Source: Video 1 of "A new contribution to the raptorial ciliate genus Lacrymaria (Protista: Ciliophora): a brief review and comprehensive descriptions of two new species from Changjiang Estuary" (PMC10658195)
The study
The authors describe two single-celled predatory ciliates from brackish tidal flats at Nanhui Wetland, Shanghai, using live observation, protargol (silver) staining and SSU rRNA gene sequencing.

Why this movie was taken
It is part of the live description of Lacrymaria songi, filmed in what the authors call the predatory state. The cells came from raw cultures in Petri dishes with rice grains added to grow bacteria as food. Live cells were viewed by bright field or differential interference contrast; the mode used here is not stated. There is no fluorescent marker, so colours are not reporters. The genus has a small head on a retractable neck, joined to a trunk. Single panel. No clock or scale bar is visible, and frame interval and magnification are not given; extended cells are a few hundred micrometres long. The paper does not identify the filaments and particles also in view.

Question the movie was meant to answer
How do the neck and the trunk of a live cell behave in the predatory state?

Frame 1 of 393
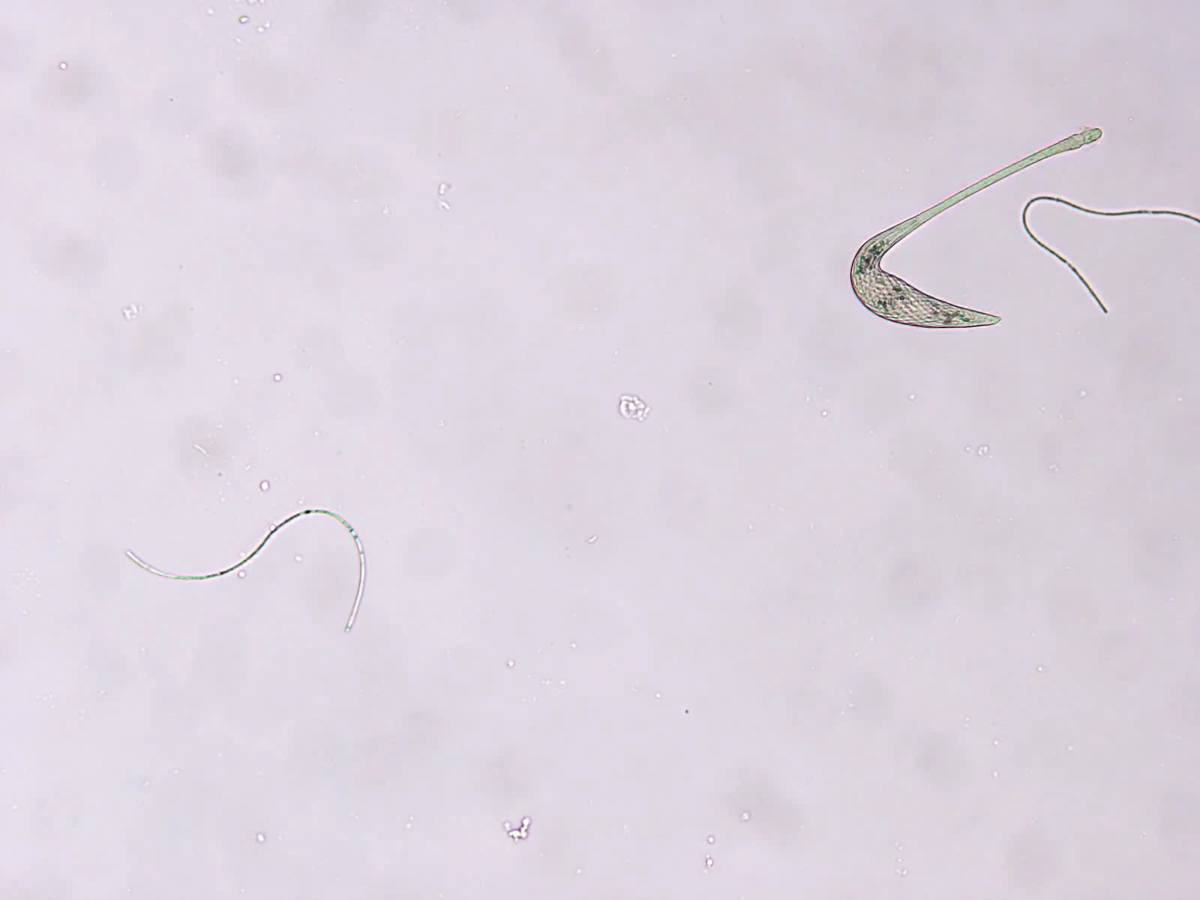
The system is one free-living cell, *Lacrymaria songi*, built as a hunting device: a small head that bears the mouth, a retractable neck, and a trunk that holds most of the cytoplasm. In the related *L. olor*, beating head cilia help pull the neck out and steer it. Calcium-triggered contractile fibres under the cortex shorten it again, and helical microtubule bands let the surface fold and unfold without tearing. Toxic extrusomes in the head subdue prey on contact. The movie asks how neck and trunk share this work during predation.

Here the cell has its neck out, nearly straight and roughly as long as the trunk, ending in a small knob-like head set off by a slight collar. The trunk bends sharply near the neck base and tapers to a pointed tail, so the cell body is flexible as well as the neck. Crossing oblique lines on the trunk fit spiral ciliary rows and ridges, probably seen on both faces of a translucent cell. Dark inclusions sit in the trunk and are largely absent from the neck; they may be food vacuoles or stored material. The head touches neither prey nor the nearby filament, so the cell is probably searching, though one frame cannot show whether the neck is extending, holding or retracting.

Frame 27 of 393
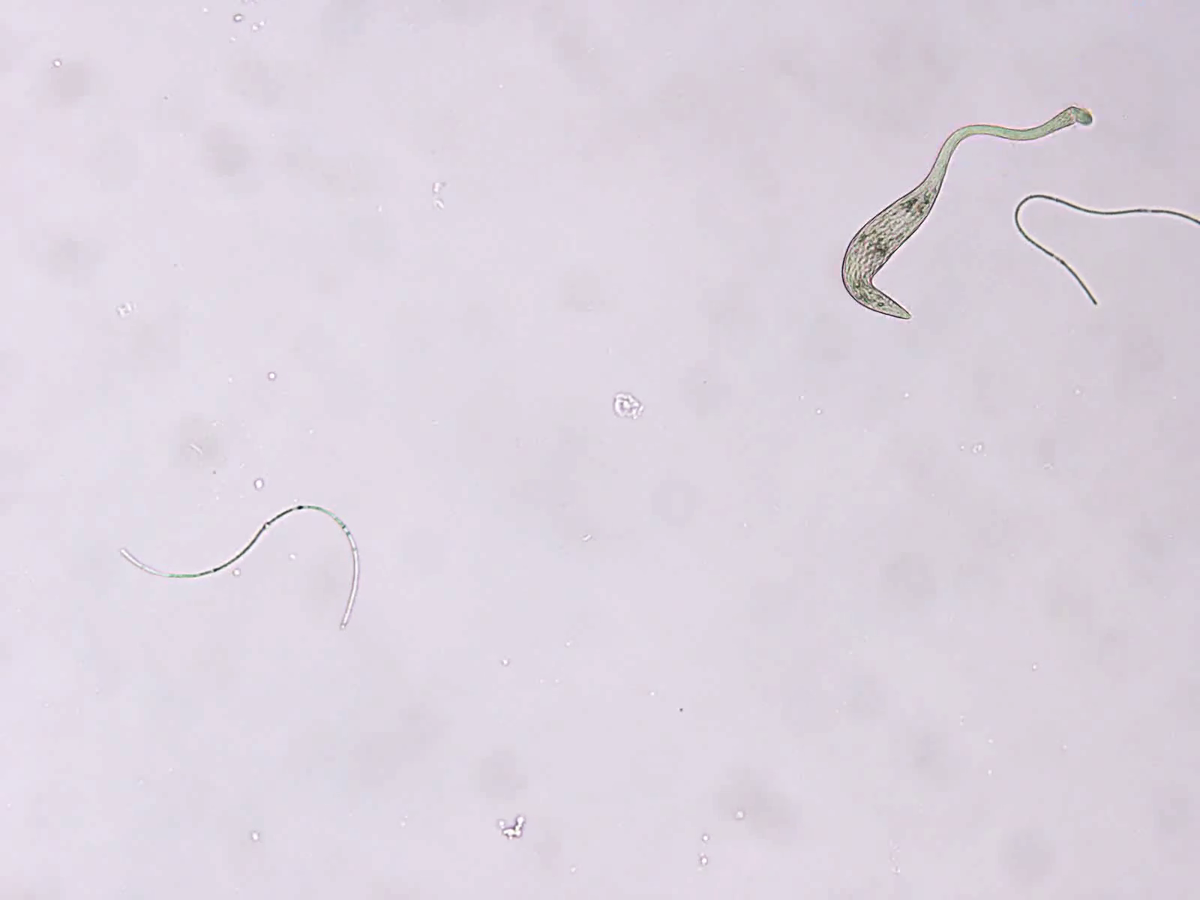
The cell is casting: it reaches out, swings its head to a new direction, then partly withdraws. This settles the earlier doubt, because the neck was extending at the start, by about a fifth. It lengthened while nearly straight, turned away from the nearby filament, and then shortened into an S-shaped curve with the head tilted at the collar. The smooth, graded folding suggests slackening or partial contraction rather than an all-out retraction, with head cilia probably still steering.

The trunk joins in. Its bend stays almost fixed in the water while the body slides forward through it by over a third of a trunk length, carrying the inclusions along, so the bend now lies near the tail. Probably ciliary traction, perhaps led by the head, draws the trunk along this curved path. The trunk was slimmest just before the neck folded. It then thickened and slipped back slightly as its inclusions moved about a tenth closer together, so both regions shorten together. No capture is visible, but the head was out of the field for about ten frames around full reach, so contact there cannot be excluded.

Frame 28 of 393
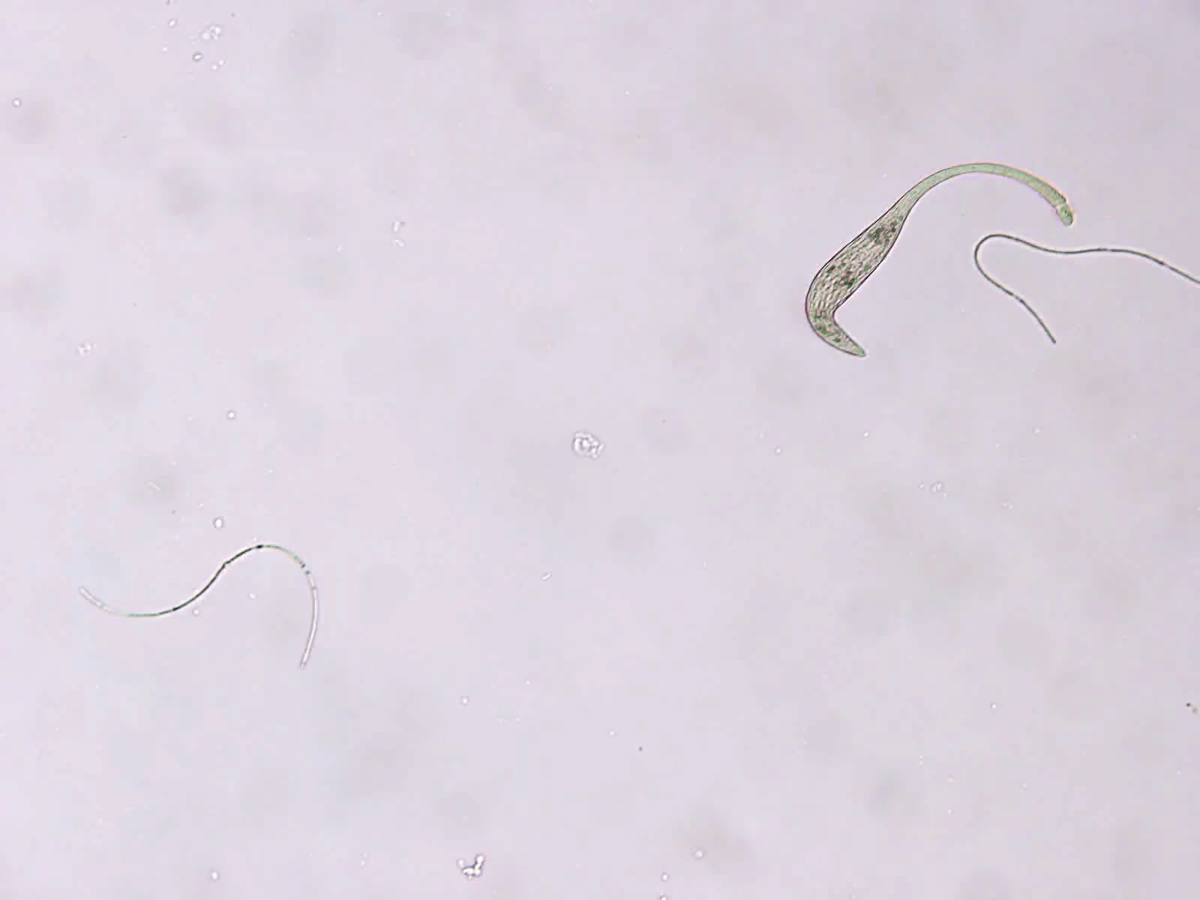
The neck now sweeps the head back toward the nearby filament while the trunk serves as a nearly still base. In one frame interval the neck's S-curve opens into a single smooth arch, and the head travels about a third of the neck's length, stopping just short of the filament. The trunk keeps its hook and inclusion pattern; its apparent displacement is shared by the filament and debris, so it reflects field movement rather than swimming.

The neck keeps at least its former length, perhaps slightly more, so the earlier shortening did not continue into retraction. At this scale viscous drag stops passive coasting, so something must drive the swing: probably head cilia pulling the tip around, though release of bending stored in the neck cortex could contribute. The head also comes into line with the neck tip, suggesting a flexible joint at the collar. No contact or capture is visible, and the approach need not mean the cell has detected the filament.

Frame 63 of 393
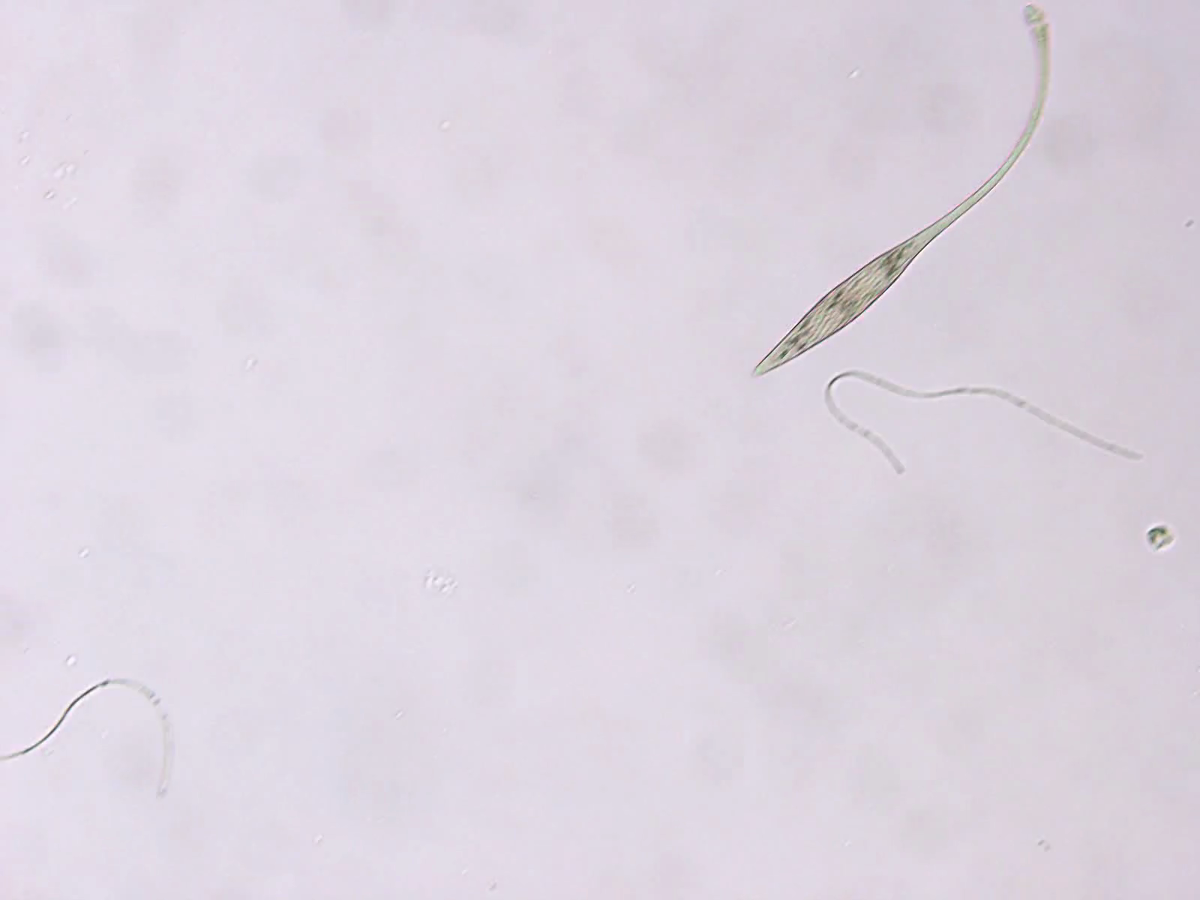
The cell meets the line of the filament, draws back for a moment, then changes its search direction and brings the whole body along. As the sweep ends, the head reaches the filament. One frame interval later the neck has shortened by about a tenth and bent, pulling the head away while the trunk stays put. Light contact could have caused this, but the head returns at once and crosses over or under the filament, which neither bends nor shifts, so it was probably at another depth and was not seized. During the crossing a fringe of short cilia briefly shows on the head in front of the collar, the organelles likely to steer it.

The neck then loops until the head overlaps the trunk near the neck base, before flinging out straight, away from the trunk. This wide casting, with the hooked trunk still serving as a base, fits active steering by head cilia, perhaps aided by elastic recoil of the looped neck.

Only after the neck is straight does the trunk follow: it slides forward by over half a trunk length, loses its tail hook and becomes a slim spindle, then slows. That order fits pulling from the front, though trunk cilia may contribute. The head is out of the field for most of this glide, so neck length and prey contact there are unknown; when it returns, the neck is long and bent near its tip.

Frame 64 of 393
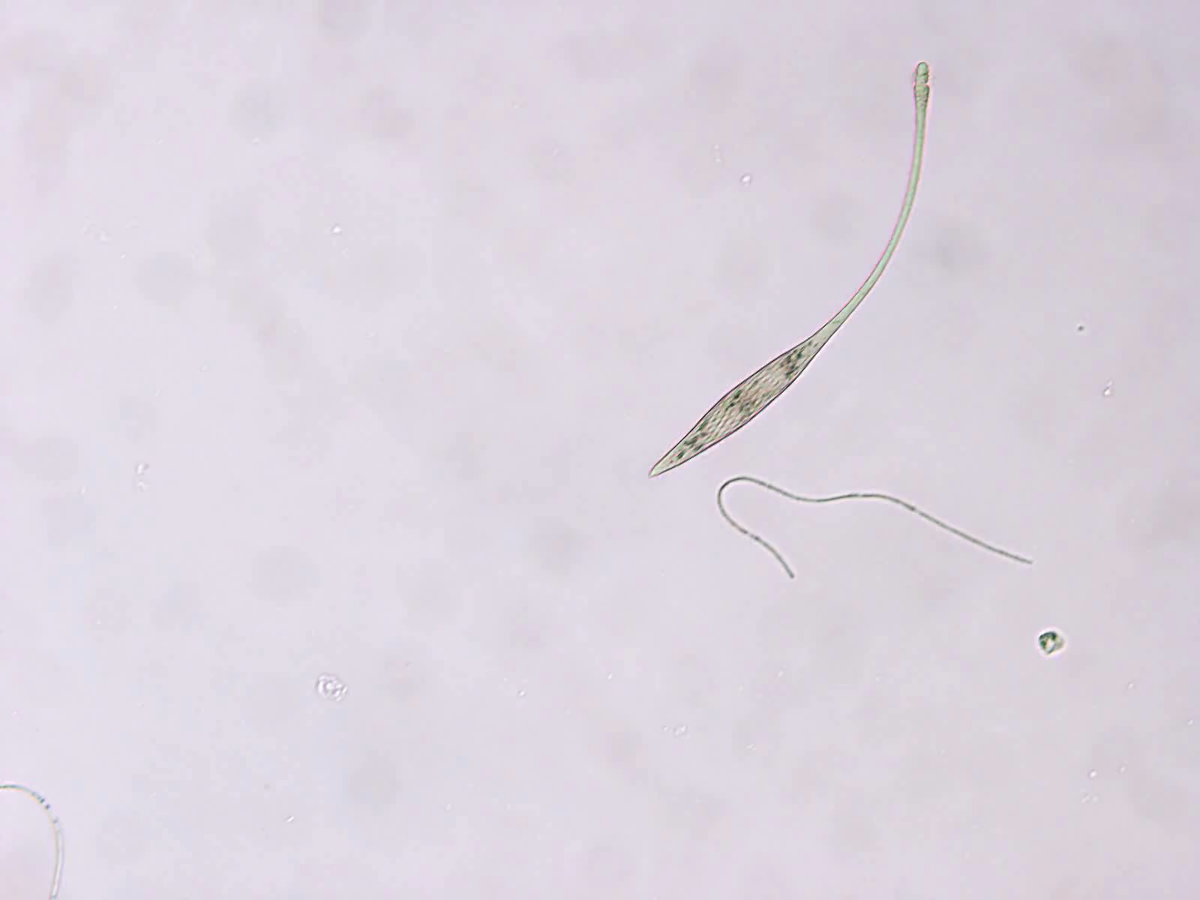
The cell is reaching forward again from the front while its tail stays almost in place. Measured against the filament and the small round body, whose shared shift shows that the field moved, the head advances by about a fifth of the neck's length, whereas the tail creeps only slightly. The difference is taken up by straightening of the bend near the head and apparently by a slight lengthening of neck and front trunk, though changed focus makes small length differences uncertain.

This head-first order supports the earlier idea of traction at the front, probably by head cilia, with the cortex yielding as its pleats unfold. Ciliary drive along the trunk cannot be excluded, but on its own it should carry the tail forward more. The trunk remains a slim, unhooked spindle with the same inclusion pattern, so it has not contracted. The head, now fully in view, carries no visible prey, so the cell is probably still searching.

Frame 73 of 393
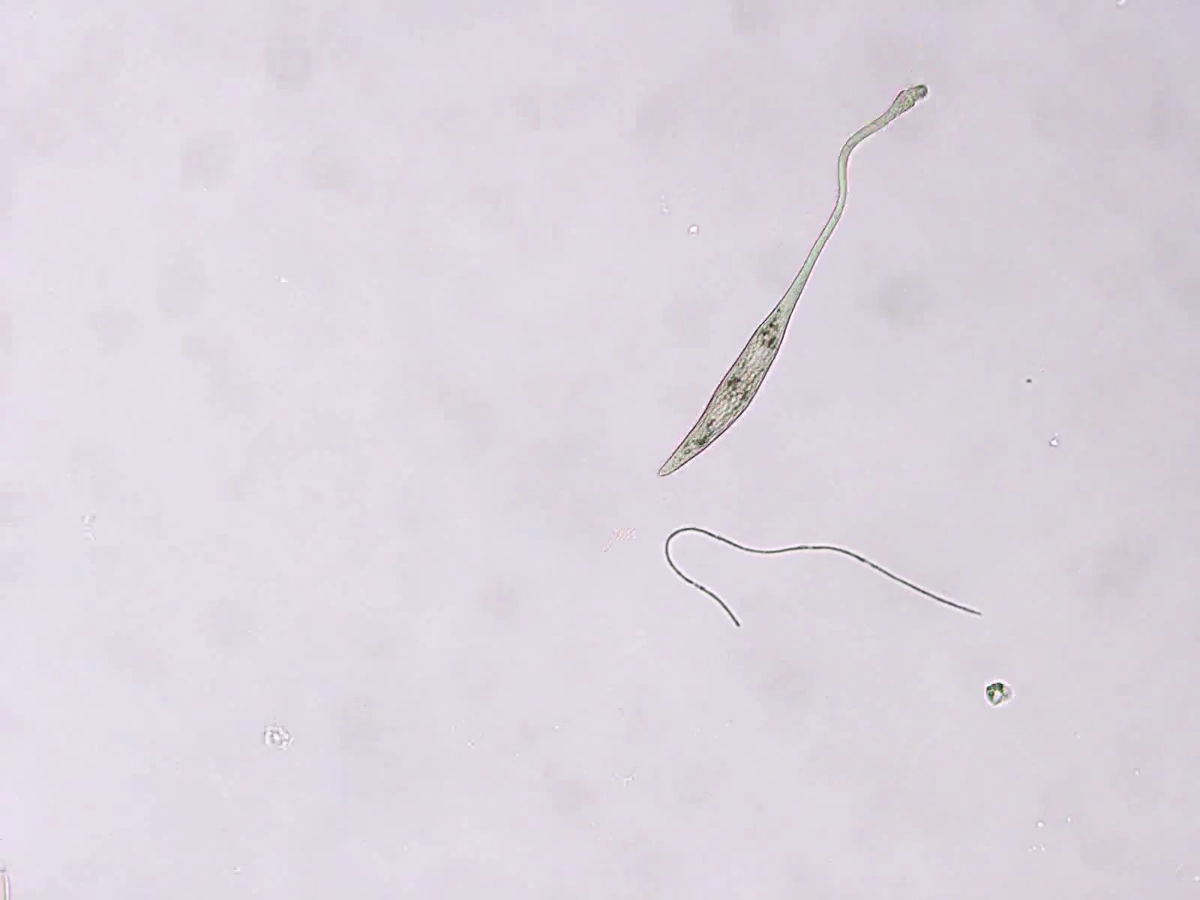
The cell ends its forward glide and folds its neck while the trunk holds position. First the neck straightens and lengthens slightly, and the trunk swings into line behind it. Measured against the filament, the tail now advances steadily along with the head, so the earlier reach passes into whole-body movement. Traction by head cilia would explain this alignment, but trunk cilia could now be contributing too.

Then, within two frame intervals after a slower seven-frame advance, the head draws back while the tail and neck base stay almost in place. The neck loses roughly a fifth of its length, thickens behind the head and kinks into an S in its front half. Contractile fibres in the neck cortex probably pull it in locally, with the slender shaft buckling as it shortens. Unlike the earlier fold, the trunk does not clearly shorten, suggesting that neck contraction can be controlled separately.

The head reached the field edge, so a touch there could have triggered the withdrawal, but no prey is visible.

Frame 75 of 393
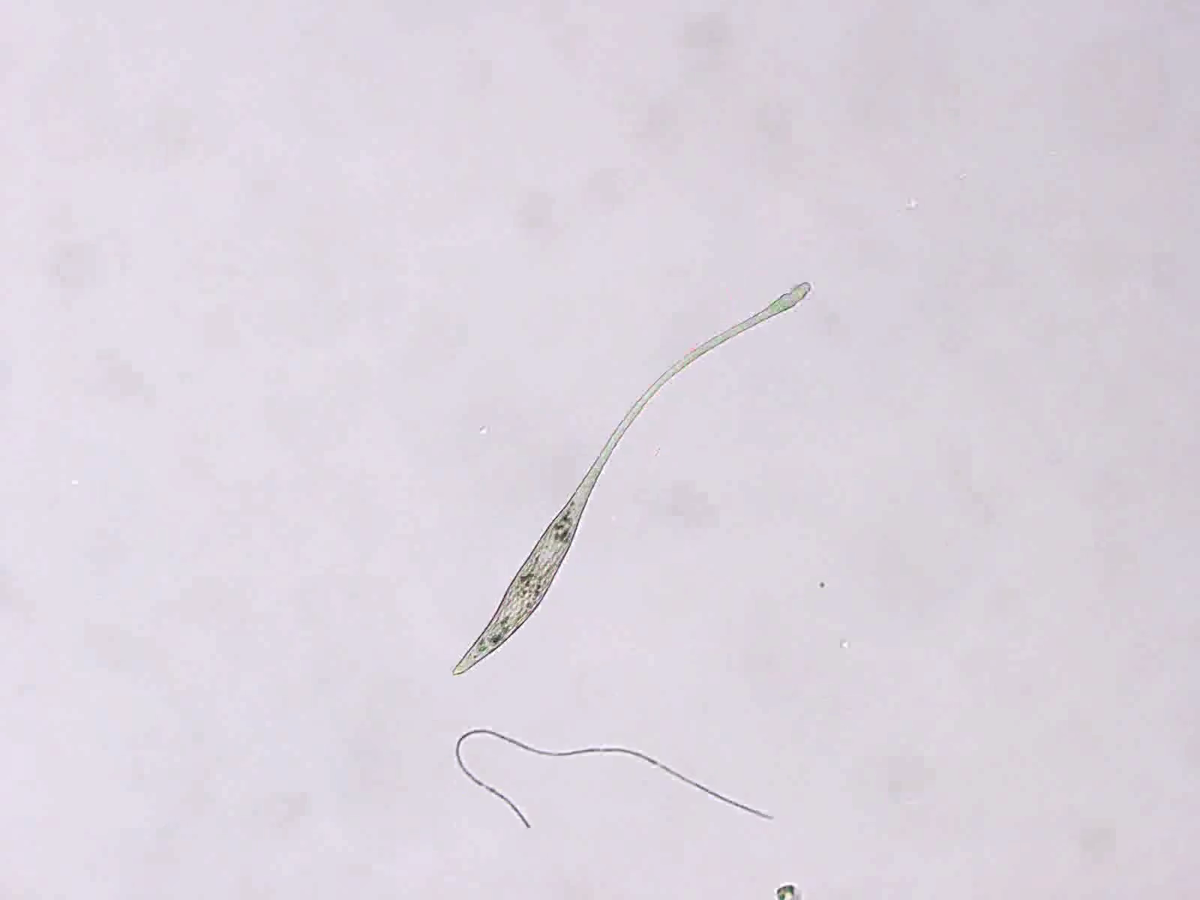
The cell turns its brief withdrawal straight into another cast: within two frame intervals the neck unfolds and reaches out in a new direction while the trunk stays put. Measured against the filament, the tail and neck base hardly move, so the cell's apparent travel belongs to the field.

The neck's S first opens into one broad arch as the head swings sideways. The arch then flattens as the head pushes outward, and the neck regains roughly the fifth of its length lost earlier. It slims again behind the head, although tilt out of focus could account for part of the apparent lengthening. The earlier contraction was therefore brief and partial.

Probably the contractile fibres relaxed and head cilia drew the neck out again, unfolding its cortex. Elastic recoil may have helped straighten the bend. The trunk's unchanged outline and inclusions strengthen the case for separate neck control, probably with drag on the bulky trunk providing the anchor. The visible head carries no prey, so this looks like continued searching.

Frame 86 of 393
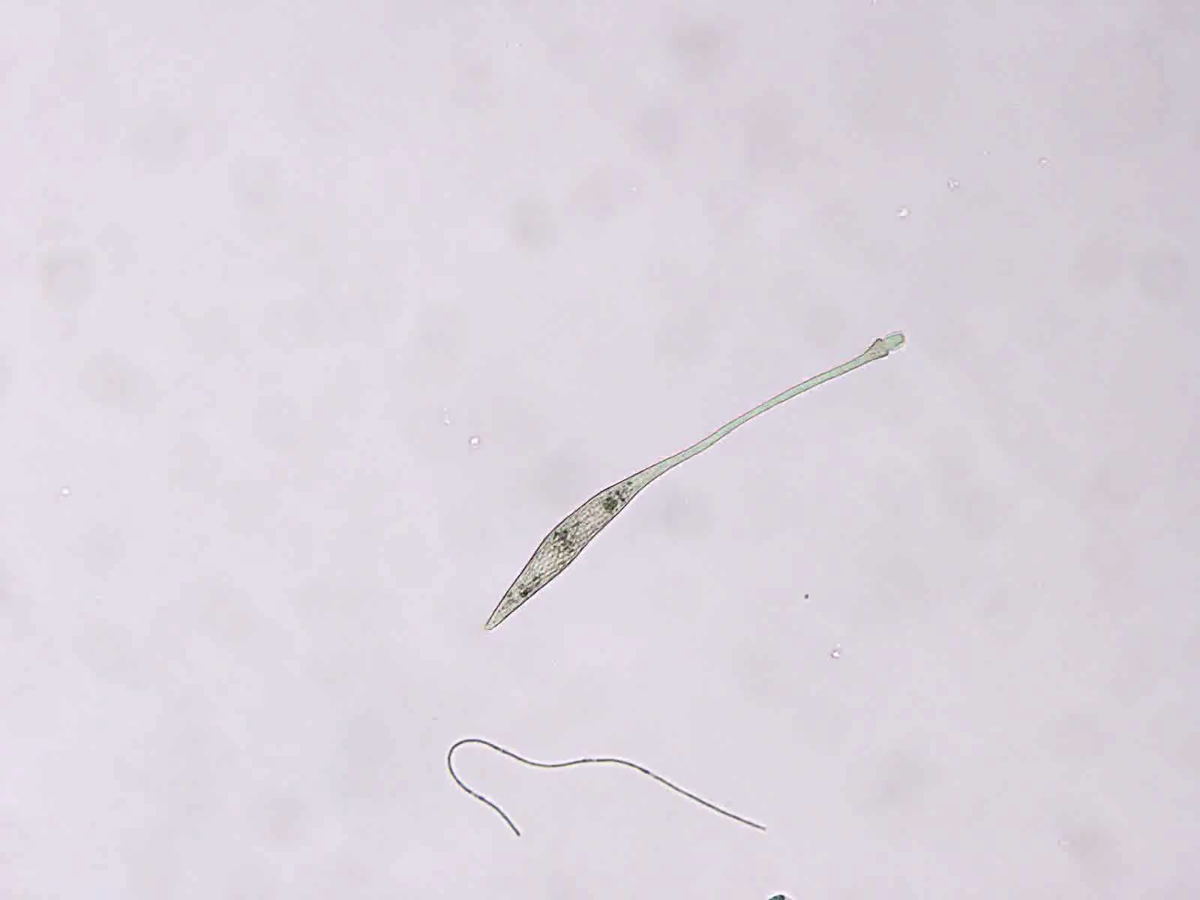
The cell repeats its withdraw-and-cast cycle, then brings the trunk along with the new reach. The neck first folds again, drawing the head back into a kink while the tail stays almost in place. Within the next two frame intervals it reaches out at a new angle. This quick repeat supports separate neck control, probably brief contraction of cortical fibres followed by pulling from head cilia.

The neck then straightens more slowly, and the trunk swings toward its line. Measured against the filament, the tail starts forward during this new reach and keeps a fairly steady pace, gaining a little over a quarter of a trunk length by the end.

In the last frame interval the head draws back and the neck loses about an eighth of its length, and the trunk's advance stops at the same moment. Forward travel therefore ends as the neck begins to shorten, which fits a single switch affecting both, such as head cilia ceasing to pull. The trunk keeps its length and inclusion pattern. The head, sharply set off at its collar, carries no visible prey.

